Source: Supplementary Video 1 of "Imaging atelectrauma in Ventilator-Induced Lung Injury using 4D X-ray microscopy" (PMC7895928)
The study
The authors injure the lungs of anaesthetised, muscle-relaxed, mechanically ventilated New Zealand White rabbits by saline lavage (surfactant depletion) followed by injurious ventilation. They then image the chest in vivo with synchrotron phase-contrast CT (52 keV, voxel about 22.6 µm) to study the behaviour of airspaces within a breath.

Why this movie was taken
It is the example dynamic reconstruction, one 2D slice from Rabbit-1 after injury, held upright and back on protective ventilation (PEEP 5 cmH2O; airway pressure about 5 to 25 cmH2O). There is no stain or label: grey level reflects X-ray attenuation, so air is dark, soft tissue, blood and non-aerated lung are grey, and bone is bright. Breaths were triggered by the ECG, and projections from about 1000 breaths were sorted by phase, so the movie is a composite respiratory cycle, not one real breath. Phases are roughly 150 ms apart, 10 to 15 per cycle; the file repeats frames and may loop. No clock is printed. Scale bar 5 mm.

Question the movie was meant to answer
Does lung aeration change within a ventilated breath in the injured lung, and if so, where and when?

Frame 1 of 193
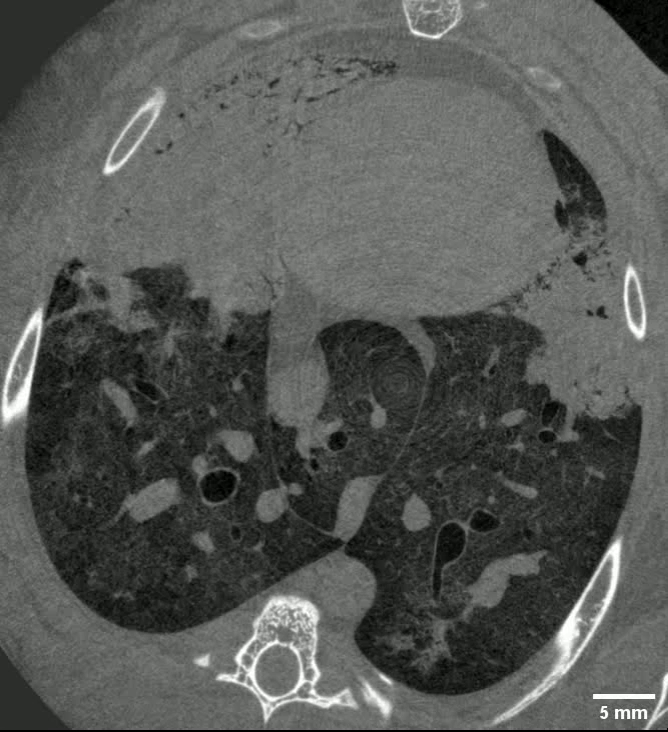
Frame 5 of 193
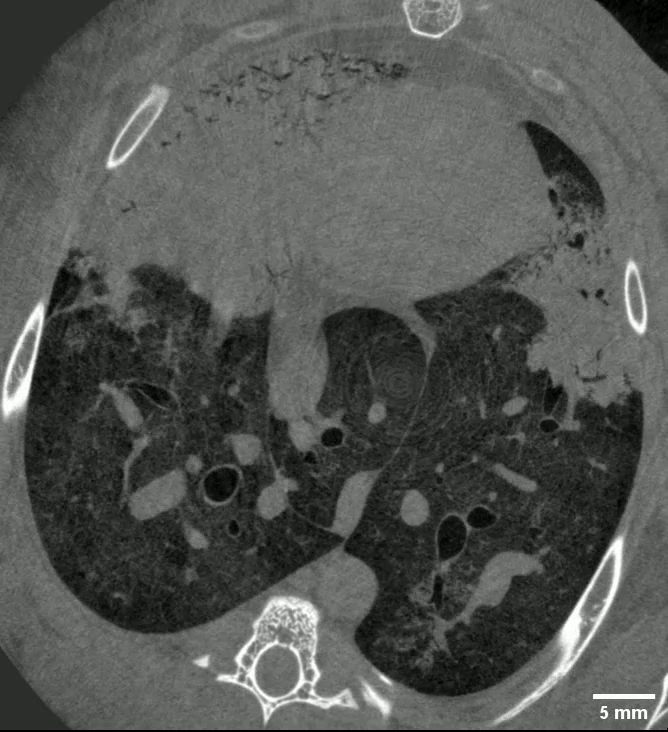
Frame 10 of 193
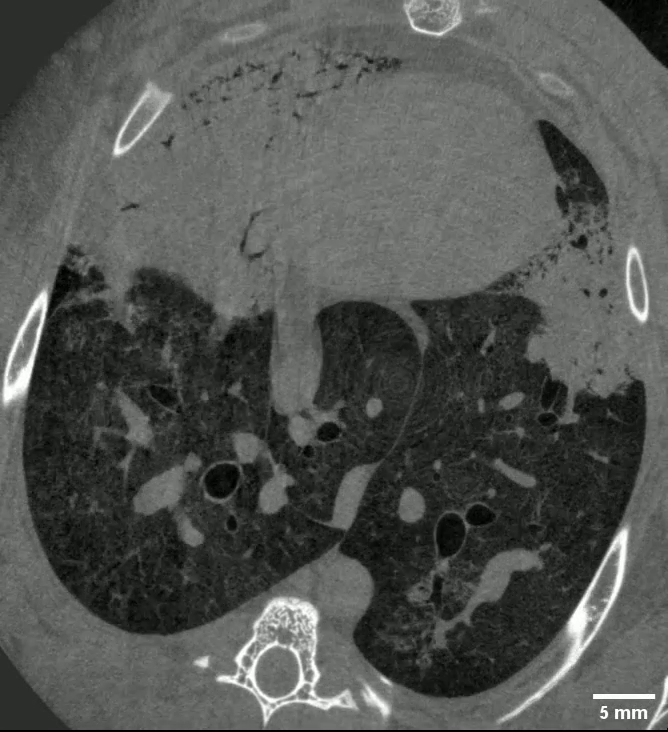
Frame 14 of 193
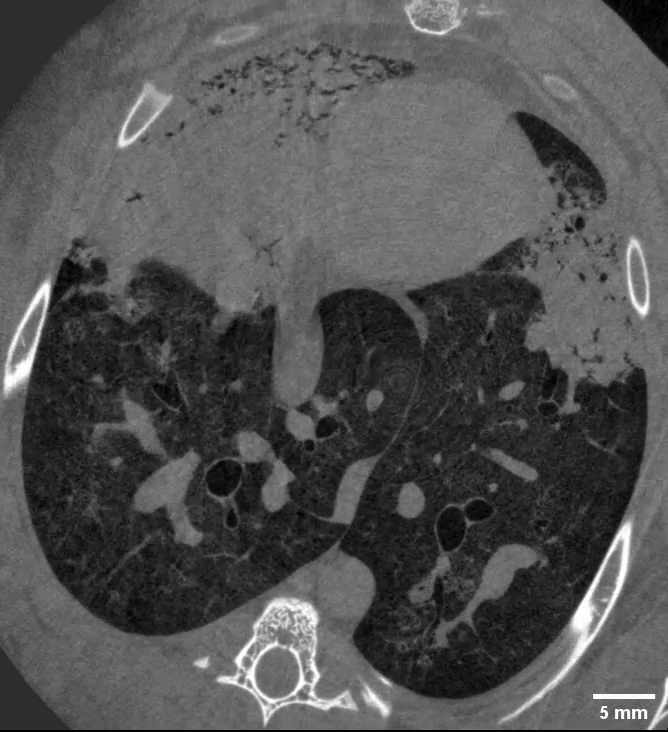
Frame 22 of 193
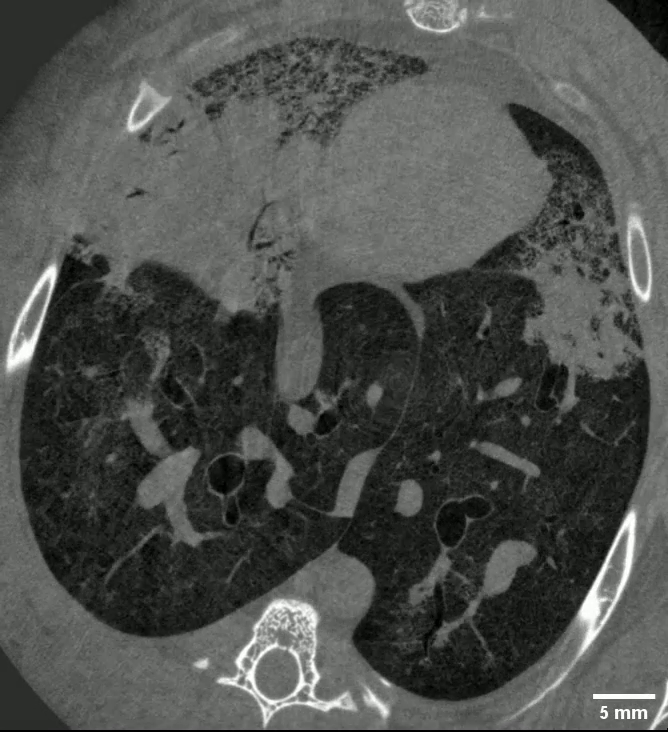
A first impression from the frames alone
ECG triggering locks a contracted heart to peak inflation and an enlarged heart to end-expiration, so the two effects on marginal gas add. Seen: near peak volume (frames 22-25) the heart is small and withdrawn from the lung; at the low-volume extreme (frames 1 and 50) it is enlarged. It alternates on almost every phase, and the triangle follows it. Established: ECG-triggered breaths keep a fixed relation between cardiac and ventilator phase, and phase sorting preserves it. Inference: comparing peak with trough also compares a small heart with a large one, so recruitment attributed to pressure near the heart may be overstated. For the rabbit, heart and ventilator would unload and load the same margins together in every breath. Comparing frames 5 or 48 with frame 22, all contracted, still shows a large gain, so heartbeat does not explain everything.

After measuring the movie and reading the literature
Heartbeat adds a little to apparent lung reopening
In this one rabbit, every breath was started by the heartbeat, so the scan's twelve images alternate between a filled and a contracted heart; this clearly changes the air seen in one strip behind the heart, while most of the gain in air in the two nearby zones of reopening lung remains when heart phase is matched.

What cannot be tested here comes first: no movie shifts the trigger, shows another animal or gives three-dimensional heart volume, so cause is inferred from one slice of one rabbit.

The heartbeat is plainly visible. Twelve images loop four times. The heart is enlarged in all six even images and contracted in all six odd ones: the visible sector is 189 mm2 at the trough, 121 at peak, with a half-beat swing of about 31 mm2 at matched lung volume. The left triangle's tip moves with it in 12 of 12. Methods explain this: breaths start on an R wave, and images were reconstructed at each QRS and 150 ms later.

The first reader is right that peak versus trough also compares small with large hearts. Three corrections follow. Frames 1 and 50 are the same image. Less than half of the 68 mm2 heart difference is heartbeat; the rest is inflation or movement through the slice. Pressure peaks between a contracted and a filled image, by inference from Fig. 5, so 'contracted at peak' partly reflects the instants chosen.

How much gas is at stake? With both hearts contracted, the triangle keeps 18.9 of 20.9 mm2 and retrosternal lung 23.9 of 26.4. With both enlarged they keep 14.4 and 23.5, the second image being past peak. The adjusted heartbeat terms are 3.0 and 3.3, fragile and non-significant respectively. The wedge behind the heart carries a clear term, 10.6 of 34.6, in 12 of 12 phases. Against a purely local, small effect, the whole left lung carries 21.4 of 138, and dorsal right lung alternates in the opposite direction; dorsal left shows none. The effects therefore add, but pressure dominates in the two zones of reopening lung. Whether the wedge opens or merely slides is unresolved.

The source presents synchronisation as a remedy for motion and, in what I read, does not treat cardiac phase as a covariate. Its curves compare consecutive registered frames, which in Rabbit 1 always cross cardiac phase. In two of two late-expiratory beats, closing pixels alternate: 5756, 10572, 5772, 9228, the unremarked zigzag of Fig. 5, Rabbit 1. Over the breath only 8 of 12 transitions fit, and most other rabbits show no such zigzag. Registration error remains possible.

Heart-driven expansion of adjacent lung is already published in mice. What remains is a modest caution: in this scan, compare frames of the same cardiac phase before reading peak-trough gas beside the heart as pressure-driven recruitment.

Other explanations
1. Through-plane movement. FOR: single slice; heart area changes 29-45 mm2 within matched phases; dorsal-right opposite alternation could be vessels or tissue moving through the slice; authors correct vertical translation. AGAINST as sole respiratory cause: cannot alternate every 150 ms while rib position is smooth (0.7 px of 46, 8/12 signs). Cardiac through-plane motion is not excluded. Likelihood it supplies about half of the peak-trough heart difference: 0.6.
2. In-plane sliding of already open lung into space left by the heart, without opening. FOR: wedge bands 0.6-4 mm from the border change by only -0.06 with the beat vs +0.22 to +0.29 tidally; near-apex bands have opposite signs (+0.10, +0.05). AGAINST: outer bands change more (wedge 4-7 mm -0.115; upper apex 2-4 mm -0.213; apex 4-7 mm -0.049), although bands that move with the heart also sample different tissue; registered Video 2 shows a late-expiratory beat effect. Likelihood it is the main form of gas alternation: 0.6.
3. Registration or threshold error in Video 2 and Fig. 5 (authors admit boundary artefact). AGAINST: beat effect also in dorsal pixels (9/12). Likelihood for the late-expiratory zigzag: 0.5; untested.
4. Decoder, loop or reconstruction artefact. AGAINST: same in four loops, 12/12, matches Methods. Likelihood 0.02.

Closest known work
Nearest: PMC5862895 (opened): ventilated mice, synchrotron 4D; heartbeat displaces and expands lung near the heart, of similar maximum magnitude to ventilation in some areas. Same: mechanism, localisation, separating heart from ventilator. Differs: no lavage injury reported in the passages read, gas mixing not recruitment, no R-wave-locked peak/trough comparison.
PMC8942151 (opened): healthy rats, R-wave-triggered breaths, deformation from breathing or cardiac activity. Same: synchronisation. Differs: no estimate of cardiac bias in recruitment in passages read.
PMC13156363 (keyword passages): review; cardiac gating and motion artefact, not this confound.
LEFT AS NEW: the size of the heartbeat term in this injured-lung scan, and the unremarked beat-locked zigzag in Rabbit 1. No paper found doing this (titles and abstracts only).

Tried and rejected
Whole-heart segmentation: right side fused with collapsed lung, so only the visible sector used. High edge thresholds leak. Retrosternal heartbeat term not significant; triangle term fragile. Heart-following bands to separate opening from sliding: mixed signs, inconclusive. Dorsal right as a clean control: rejected, it alternates the opposite way 12/12. Neighbour-difference alternation in gas is biased by the sharp inspiratory peak, so regression and matched pairs preferred. Beat-locking of the full recruitment map: 8/12, rejected as a general statement. Permutation tests treat 12 autocorrelated phases of one rabbit as exchangeable; descriptive only.

